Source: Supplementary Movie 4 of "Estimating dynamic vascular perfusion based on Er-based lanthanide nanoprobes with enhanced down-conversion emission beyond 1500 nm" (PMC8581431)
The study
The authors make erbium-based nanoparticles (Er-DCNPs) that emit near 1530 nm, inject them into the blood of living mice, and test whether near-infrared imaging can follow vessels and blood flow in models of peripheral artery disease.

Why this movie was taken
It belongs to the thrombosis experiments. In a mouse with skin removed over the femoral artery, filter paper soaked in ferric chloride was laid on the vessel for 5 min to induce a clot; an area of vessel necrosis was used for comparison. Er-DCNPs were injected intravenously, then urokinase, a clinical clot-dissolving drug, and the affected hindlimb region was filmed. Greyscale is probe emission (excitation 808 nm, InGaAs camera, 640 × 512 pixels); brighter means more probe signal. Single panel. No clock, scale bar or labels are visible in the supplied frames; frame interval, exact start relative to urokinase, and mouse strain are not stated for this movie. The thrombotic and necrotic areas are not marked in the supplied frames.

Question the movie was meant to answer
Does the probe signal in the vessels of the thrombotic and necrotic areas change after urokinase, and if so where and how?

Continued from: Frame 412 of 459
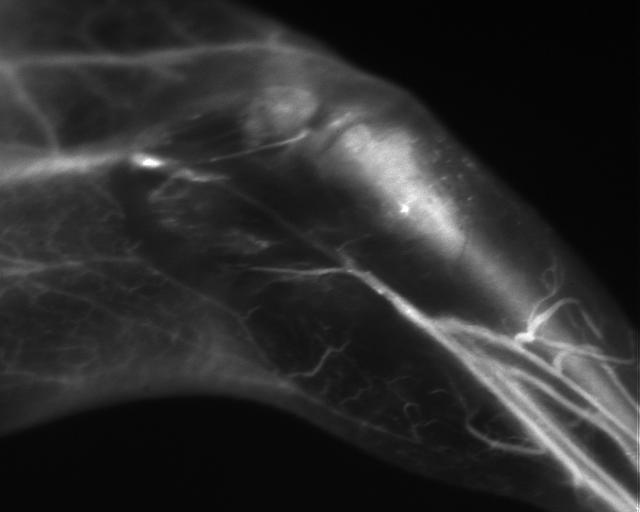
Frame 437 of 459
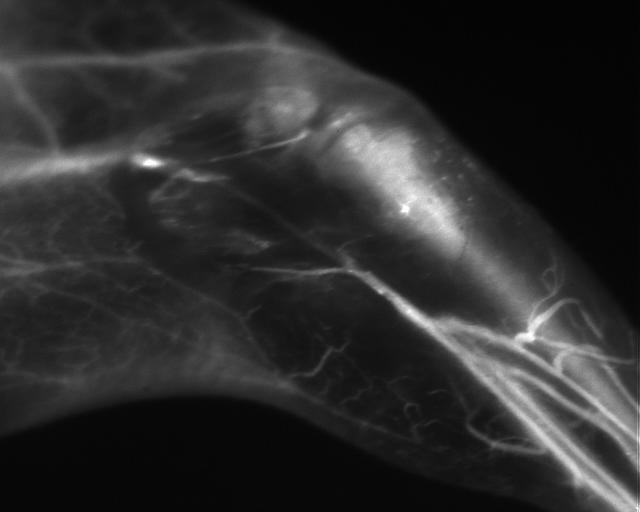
The limb's blood distribution hardly changes over this interval, and the tissue stays still, so this steadiness cannot be blamed on movement hiding a vascular change. The ankle and lower-leg vessels keep the same widths and branching and remain evenly filled, and the reconnected vessel keeps its bright focus. Faint parcels still slide footward through that focus, so steady signal here means balanced delivery and removal of labelled blood, not stopped flow. The small bright point beside the notch stays in place while this blood passes.

The suspected block is a more informative place. Labelled blood still stands upstream of it, so a substantial reopening should brighten or widen the faint continuation beyond the stub, and neither happens. Urokinase has therefore not visibly restored this route, although a thin channel through remaining fibrin, or a vessel that is narrow for another reason such as spasm, cannot be excluded. The probable marrow signal also holds steady, as expected for retained probe.

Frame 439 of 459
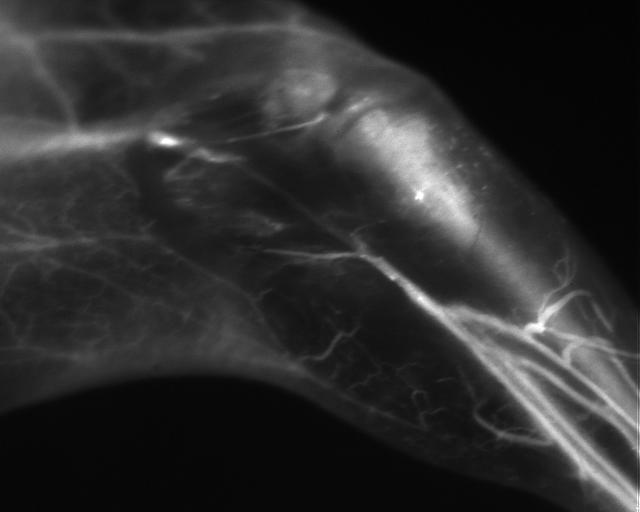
The limb moves abruptly as a whole again, while its labelled blood stays distributed as before. The stub, thigh vessels and mid-limb glow are carried together, with displacement falling steadily toward the ankle, so the leg probably swung about a partly restrained foot. A twitch, body shift or handling could do this; whether it will reverse is not yet visible. The brief haze and shadow vessel during the step are movement overlap, not probe leaking out or a new channel, because both vanish one frame later.

Once the tissue is sharp again, the reconnected vessel still holds its bright focus and its small bright point, one more jolt that failed to dislodge what is probably probe held at the wall. The probable marrow signal keeps its outline and bright spot, as expected of probe retained within a firm structure. The stub's bright spot also survives and its continuation remains faint, so mechanical disturbance has not visibly freed the suspected block, and urokinase still shows no upstream reopening.

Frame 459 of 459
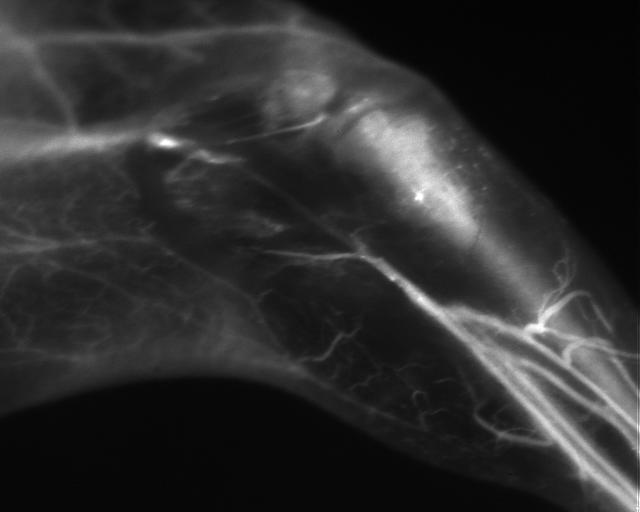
The limb ends the movie with its labelled blood holding steady. The thigh stays where the last jolt left it, so a lasting body shift or handling fits better than a twitch that would relax. The stub keeps its bright spot and small looping branch, and its continuation remains thin and faint. The reconnected vessel keeps its bright focus and its small fixed point, which has slowly gained probe, and the probable marrow signal is unchanged.

Across the movie, labelled blood changed mainly below the suspected block: it filled the distal vessels and a side branch early, entered at the muscle-branch junction, crossed the gap and then kept flowing slowly footward. Beyond the stub it only crept a short way along a small branch. Probe also built up at fixed places, in the stub, at the vessel-edge point and within the probable marrow. Collateral supply, or reversed venous flow, explains the refilling without clot lysis, though urokinase may have helped by loosening fibrin. The suspected block itself never visibly reopened. Because the thrombotic and necrotic areas are unmarked and the timing of urokinase is unknown, this movie alone cannot assign the early filling to the drug or compare the two injuries.

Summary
The femoral vessels carry blood between trunk and leg, and muscle branches can bypass a blocked stretch. The probe marks where labelled plasma has arrived, not clot or flow itself. At frame 1, labelled blood filled the trunk-side vessel to a bright stub, with a faint continuation beyond it, while distal vessels were already bright. By frame 59 a distal side branch had filled and the stub's trunkward end had brightened. By frame 83 labelled blood was entering the main vessel at a muscle-branch junction, and by frame 136 it had crossed the gap to the distal network, pushing unlabelled blood footward ahead of it. A bright focus built up in the reconnected vessel by frame 195, and parcels kept sliding footward through it until at least about frame 430. A small fixed point at the vessel edge grew from about frame 250 onward. From frame 294 the limb shifted abruptly several times without dislodging these features. The stub's continuation stayed faint through frame 459. Collateral supply, or reversed venous flow, probably explains the reconnection. The broad mid-limb glow is probably probe in tibial marrow, where other work finds erbium nanocrystals in macrophages and endothelial cells (PMC10562434).

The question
The movie answers this partly. Probe signal does change in limb vessels: between frames 59 and 136 it enters at the muscle-branch junction and joins the distal network, and the connection, with slow footward flow, persists. The suspected block beyond the stub shows no visible reopening; compare frames 1, 137 and 459. Signal there only creeps a short way along a small branch. I cannot say which site is thrombotic or necrotic, because neither is marked. The rejoined stretch could be the treated thrombus and the stub the necrotic vessel, but that is a guess. Without urokinase timing or an untreated control, clot lysis cannot be separated from ordinary probe arrival or collateral filling.

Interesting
First, probe keeps collecting at the stub: its bright spot strengthens and lengthens from frame 1 until at least frame 396, while the neck just beyond it dims by roughly a fifth. This could mean probe trapped against a persisting or growing clot, or spasm of the neck; confidence in the build-up is high, in the cause low. Labelled platelets and fibrin, plus a vasodilator, would help separate these.

Second, blood in the reconnected vessel flows away from the trunk (frames 84–195 most clearly), slowly above the bend and several times faster below it. I am confident of the direction, but not whether this is a collateral-fed artery or a vein with reversed flow. In the paper's Supplementary movie 7, a broad leg vessel appears to fill the other way, from foot to trunk. Artery–vein labelling with Doppler, or tying off the muscle branch, would test this.

Third, a compact bright spot appears within the probable marrow by about frame 165 and strengthens in place until about frame 350, and the glow's extension toward the ankle brightens by over a third before frame 292. These could be phagocytes or endothelium taking up probe, or a small leak. I am confident that the spot grows, less so of the cause. Sectioning with macrophage and endothelial markers would test it.

